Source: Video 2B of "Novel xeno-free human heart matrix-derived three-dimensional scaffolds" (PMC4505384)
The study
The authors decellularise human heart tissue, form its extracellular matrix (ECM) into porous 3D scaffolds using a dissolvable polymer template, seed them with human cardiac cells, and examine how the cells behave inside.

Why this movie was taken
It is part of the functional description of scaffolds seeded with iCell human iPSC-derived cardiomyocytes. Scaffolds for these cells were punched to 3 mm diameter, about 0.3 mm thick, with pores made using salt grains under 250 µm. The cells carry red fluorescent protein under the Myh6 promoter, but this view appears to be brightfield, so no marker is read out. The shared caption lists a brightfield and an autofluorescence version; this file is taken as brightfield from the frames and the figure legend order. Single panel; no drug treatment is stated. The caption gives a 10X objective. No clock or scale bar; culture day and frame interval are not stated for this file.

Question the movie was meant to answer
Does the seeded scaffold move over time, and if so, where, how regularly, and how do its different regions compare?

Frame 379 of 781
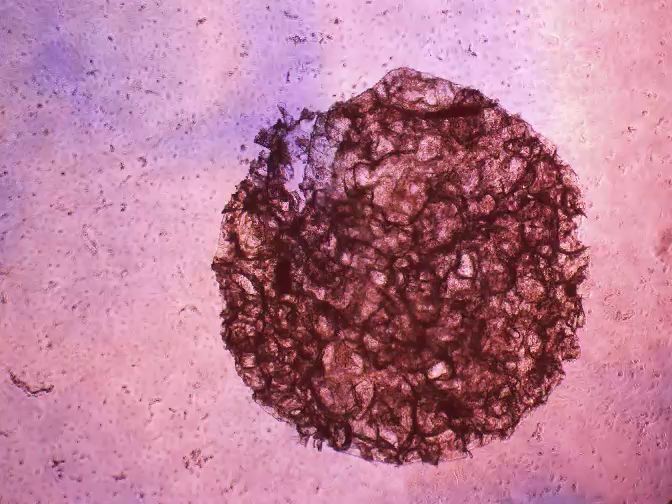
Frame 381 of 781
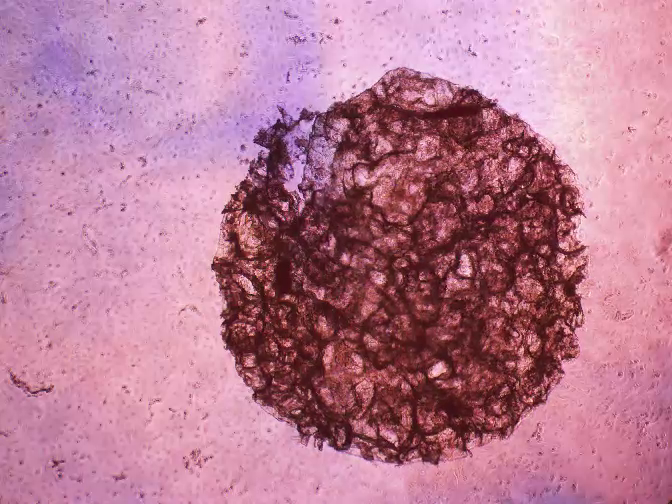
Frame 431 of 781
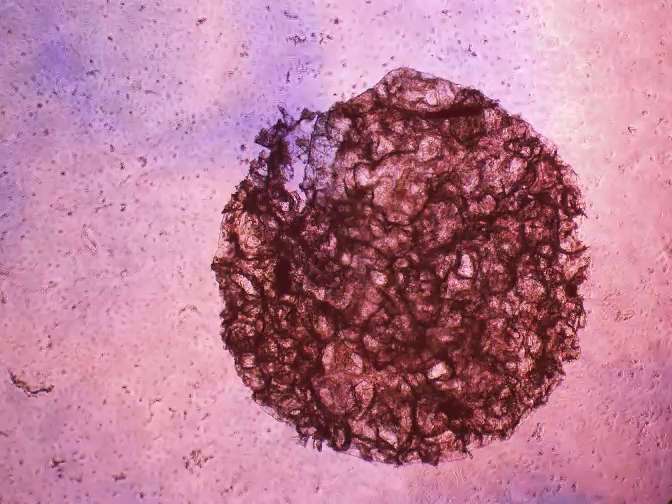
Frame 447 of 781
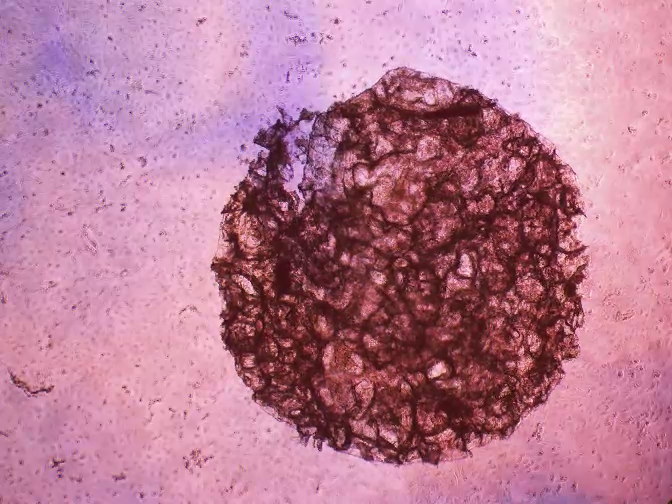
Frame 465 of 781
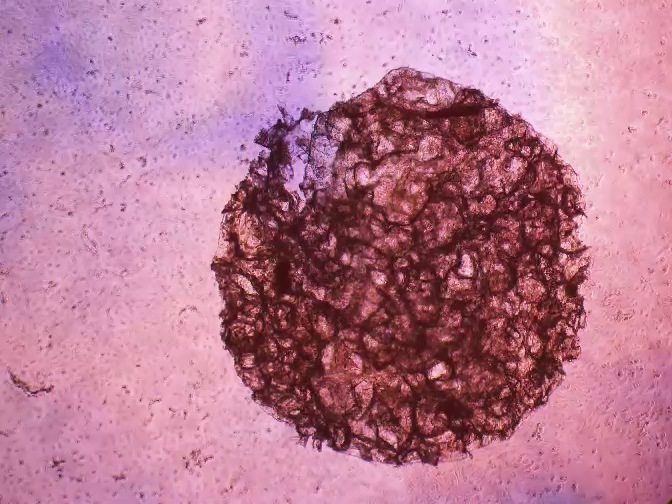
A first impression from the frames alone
One edge patch contracts alone twice, then joins the next whole-disc beat late. Near frames 365 and 475 the patch shortens by about 0.9% in area while the main disc stays at rest and is only towed. The kymograph line, which lies outside the patch, shows no beat at either time. About 22 frames later, at 387 and 497, the patch joins the whole-disc beat with a lag, although it is in step at 441 and 552. A lag that appears only after solitary beats fits cells still recovering from their own excitation. Inference: the patch holds a focus that can fire by itself, and its excitation sometimes fails to leave (exit block). A small patch driving a large, marginally coupled sheet is a known setting for such failure. The scaffold therefore moves as one unit most of the time but is not electrically uniform.

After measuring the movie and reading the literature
One scaffold patch twice contracts on its own
In one beating heart-matrix disc said to contract "as a single unit", a patch on the left edge contracted by itself twice between 15 whole-disc beats, so the disc does not always act as one; its electrical cause was not recorded.

What could not be tested comes first: nothing electrical was recorded from this disc, and no second disc exists, so any statement about excitation or block is inference.

The disc is human heart matrix carrying iPSC cardiomyocytes, described as contracting "as a single unit". The first reader saw a left-edge patch shorten alone twice. That holds: 2 events in 1 disc, among 15 whole-disc beats. Patch area falls by 0.95% at frame 365 and 0.92% at 475, a little over half its ordinary beat, while the main disc stays within 0.05% of rest. The strongest of 887 same-shape masks placed elsewhere reaches about a third of the signal. A search of 15 rest windows finds large events only at these two times and this place. A second tracker shows shortening in both directions, stretch of the tissue beside it and no change further away. The background is still. I take this as active local contraction.

That the excitation failed to leave is the simplest inference, because the rest of the disc stays slack and its next beat is not early. Both lone events follow the preceding beat by 36-39 frames, close to the coupling of one premature whole-disc beat, but the patch does not lead that beat, so a shared origin is unproven.

The lag is real but wider than claimed. The patch is late by 1.8 and 1.1 frames at 385 and 497. No other mask of 192 has as large a contrast, yet 26 also lag on both beats. Recovery of the patch and slow entry into the whole left side both fit; there are two cases and 2-frame sampling.

The patch led the first 5 of 5 beats and clearly led none of the later 10, although 3 of 192 other masks also separate early from late. In the autofluorescence movie of the same disc the patch follows 19 of 19 beats and never contracts alone. That null is strong mid-rest (17 of 17 injected dips found) and weaker at the relevant coupling (12-16 of 17), because that movie beats faster.

All five figures were viewed. None plots this event. The authors do suggest subpopulations and multiple pacemakers as causes of irregularity, and failure to invade a larger iPSC sheet is known under pacing. What remains new is a located, measured, spontaneous example, and a correction to "single unit" for this one disc.

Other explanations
1. Passive folding, tow or tilt: about 5-8%. Against: both axes shorten, the neighbour is stretched, no other moving source, no background shift. Out-of-plane motion is not measured.

2. Tracking or compression artefact: below 2%. For: frame differences peak about every 25 frames. Against: two trackers, two matched events, null controls.

3. Whole-disc excitation with force only in the patch: about 10%, untested. Against: the disc is slack at both events and beats at full strength about 20 frames later.

4. Competing pacemaker, protected focus or triggered early activity: undecided with n=2. For competition: patch timing shifts relative to the disc. It leads in 5 of 5 early beats by 0.42-0.93 frames and is within 0.06 or late in 10 of 10 later beats. In 2A it lags in the first 12 scored beats and leads in 5 of the last 6. Against: shifts are about one frame; 3 of 192 other masks separate early from late too; slow drift is not excluded.

5. Lag caused by incomplete mechanical relaxation: plausible. Patch strain has only just returned to rest before 385.

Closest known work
Nearest opened: PMC6610482. In hiPSC atrial-like monolayers with a narrow-to-wide transition, activity intermittently fails to invade the wide region at high pacing rates, worse with fibroblasts. Same: regional block in human iPSC sheets. Differs: paced, patterned 2D, optical mapping. What is left here: two spontaneous, label-free lone contractions of a located region in one 3D human-matrix disc.

PMC4505384 (source, opened): conjectures subpopulations and multiple pacemakers; no regional measurement.

PMC4452796 (opened): rat monolayers with multifocal spontaneous activation tied to lower coupling; the passages read concern propagating foci.

PMC6864514 (opened): pacemaker spheroids on rat monolayers, source-sink limits, asynchronous cells; engineered cells.

PMC5877903 (opened; the word search returned references only): model of automaticity in mixed monolayers.

PMC13351706 (not opened, abstract only): model of source-sink suppression of triggered activity.

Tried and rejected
Compression artefact, stage motion: rejected. Passive folding: not supported. Third lone event: none in 15 rest windows. Lone events in 2A: none, with reduced sensitivity at short coupling. My first 2A detector was too weak: it found only 9 of 20 injected 0.9% dips, so its null was dropped and replaced by the a check test. That first scan also returned areas of 227 and 95 cells at frame 719, at the start of a window while the disc was relaxing, and 56 cells at the upper left at frame 743, just before a beat; none lies in the patch.

Patch origin of the premature beat: not supported. "Lag confined to the patch": rejected (26 of 192 other masks). My earlier view that the lag is no stronger in the patch: also rejected (0 of 192 exceed it). The 50% onset at 385 (2.6 frames) was discounted, its baseline overlaps the lone event. Whole-disc activation direction: too noisy. Nine title/abstract searches found no report of a lone patch contraction in such a scaffold; this is not proof of absence.

